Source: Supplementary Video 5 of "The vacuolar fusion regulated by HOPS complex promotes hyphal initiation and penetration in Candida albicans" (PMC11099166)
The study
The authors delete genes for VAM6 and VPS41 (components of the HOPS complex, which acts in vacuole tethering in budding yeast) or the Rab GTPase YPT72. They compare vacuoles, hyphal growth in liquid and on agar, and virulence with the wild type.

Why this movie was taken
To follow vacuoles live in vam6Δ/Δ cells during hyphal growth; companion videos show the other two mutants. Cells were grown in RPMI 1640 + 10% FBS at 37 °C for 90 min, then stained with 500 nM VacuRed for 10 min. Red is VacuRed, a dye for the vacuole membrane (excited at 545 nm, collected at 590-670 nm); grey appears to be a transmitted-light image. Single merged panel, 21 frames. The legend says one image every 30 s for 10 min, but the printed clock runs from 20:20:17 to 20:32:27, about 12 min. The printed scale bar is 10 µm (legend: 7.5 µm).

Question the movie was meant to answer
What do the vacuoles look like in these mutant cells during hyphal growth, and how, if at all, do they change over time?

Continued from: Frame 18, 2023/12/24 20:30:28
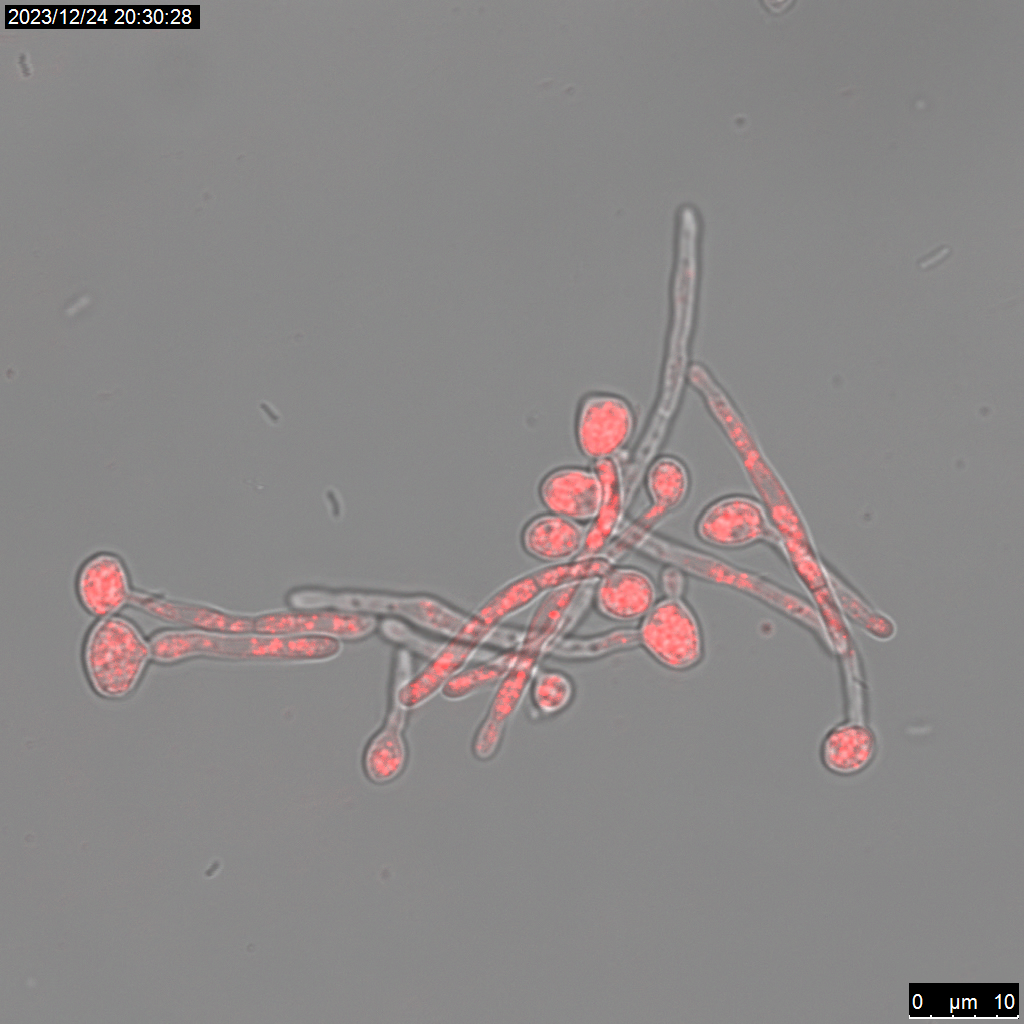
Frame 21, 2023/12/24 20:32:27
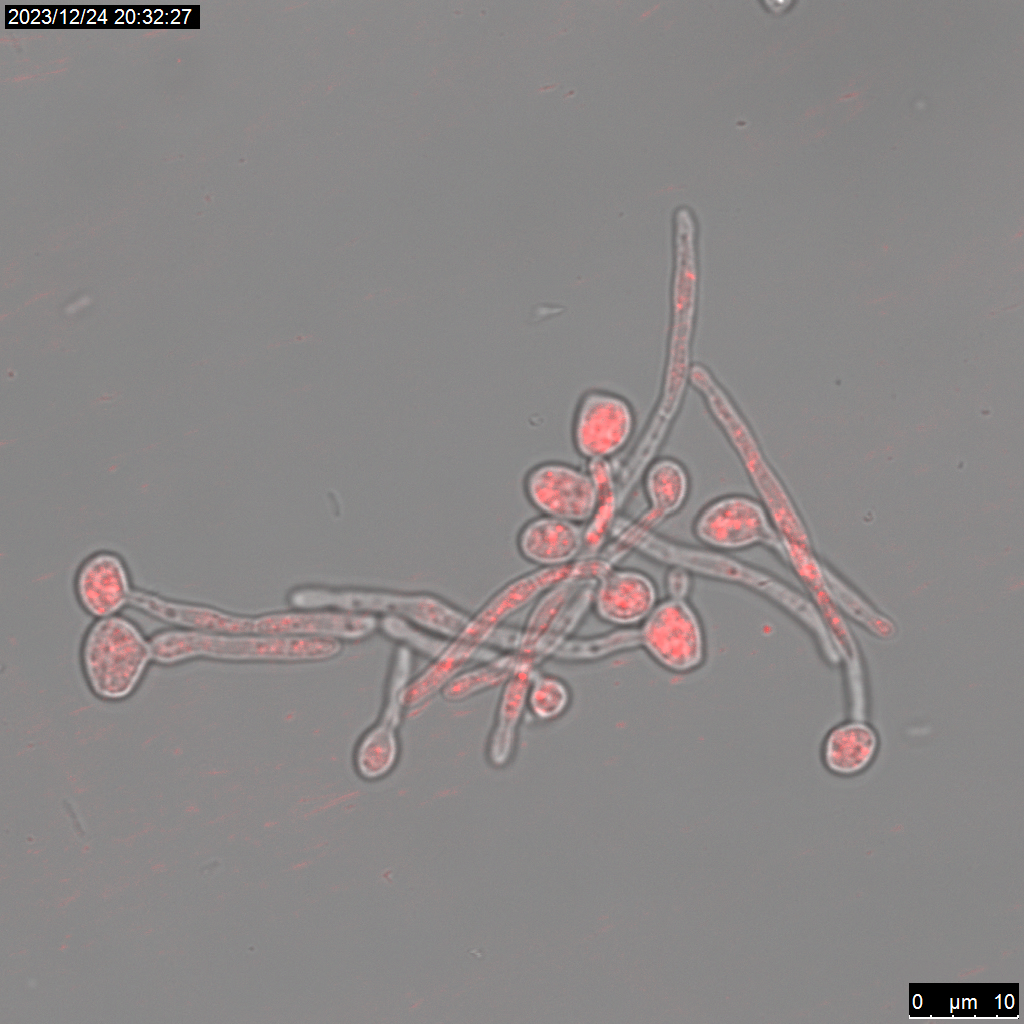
The vacuolar system ends the movie as it began, as many small separate bodies. As the VacuRed signal dims, the densely filled mothers in the tangle and the oval mother again show grains with unlabelled gaps, so their near-uniform fill was at least partly crowding and haze. No large vacuole outline emerges. The persistent fragmentation fits impaired HOPS-dependent fusion, and *C. albicans* cells lacking VAM6 likewise failed to gather their vacuoles into large ones in separate work (PMC7835768), but this movie alone cannot exclude excess fission.

The uppermost filament gains discrete bodies along its length within 44 s, while most other cells later fade. Focus contributes at first, since cell outlines change. In the last 36 s, however, the outlines hold still while label falls by roughly a tenth, so bleaching or dye loss probably adds to the dimming; neither means that vacuoles disappear. The streaks outside the cells return in the same places as before, so they are stationary material, probably dye on the glass.

The paired far mothers and their hyphal tips barely move, and the lower hypha keeps its length to within about 0.2 µm over two minutes, so it shows no resolvable extension; slow growth could still be missed.

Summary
*C. albicans* hyphae normally build large vacuoles in the mother cell and older compartments, which requires vacuoles to tether and fuse. In budding yeast, Vam6 supports this within HOPS. Here, cells lacking VAM6 have formed hyphae, but VacuRed marks many small separate bodies. At 20:20:17 they pack some mother cells and dot the germ tubes. By 20:23:50, cells that looked empty show grains while neighbours fade, so focus and tilt largely decide which cells appear labelled. From 20:23:50 to 20:27:48, hyphae coming into focus resolve bodies almost to their tips and on both sides of septa. At 20:28:18 detected signal drops and thick clumps separate into distinct grains. By 20:30:28, after a recording pause and a refocus, nearly all mothers show label, with haze that hides grain boundaries; it then dims, and grains with unlabelled gaps remain at 20:32:27. I saw no convincing fusion or large vacuole form. The likely cause is failed fusion, but fission was not measured.

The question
The movie answers largely for appearance and partly for change. In these mutant cells, vacuoles appear as numerous small bodies, mostly about 1 µm or less, clustered in mother cells and strung along hyphae. This is clear at 20:20:17, 20:26:39 and especially 20:28:18. They stay fragmented to 20:32:27, and many groups keep their place, with edge grains recognisable over minutes. Changes in brightness come mainly from focus, tilt and detection, with some late bleaching or dye loss, not demonstrably from vacuole formation or loss. Crowded mothers cannot be scored, and brief fusion or fission could be missed. No wild-type cells are in this field, but the companion wild-type recording shows ring-shaped vacuoles of 2 µm or more, and one pair that appears to become a single vacuole within about four minutes. That contrast supports a fusion defect without excluding fission; attributing it to VAM6 still needs the restored strain.

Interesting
Hyphae show little or no extension. The lower paired hypha stays about 17 µm long from 20:23:50 to 20:32:27, within about 0.3 µm, when active hyphae might add a micrometre or more. A wild-type hypha in the companion recording also adds no more than a few tenths of a micrometre in ten minutes, so dye, light or mounting is likelier than the mutation. Confidence is moderate. Time-lapse of immobilised wild-type and mutant hyphae, with and without dye, would test this.

Vacuolar bodies lie within 1–2 µm of some tips (20:27:48). Wild-type vacuoles come about as close in the companion recording, so fragmentation need not explain their position. I am fairly sure of this. Measuring tip-to-vacuole distance in many growing hyphae of both strains would show any real difference.

VacuRed may not report vacuoles alone. In the wild-type companion it spreads over minutes onto membranes lacking Yvc1, so some late haze and puncta here could be other endomembranes. Confidence is moderate; Yvc1-GFP in the same mutant cells at the same focus would separate them.

Small dark granules persist in weakly labelled hyphae (20:28:18, 20:32:27). They could be lipid droplets or vacuoles without detectable dye. Confidence in their identity is low. A lipid-droplet dye combined with a tagged vacuolar membrane protein would distinguish these.

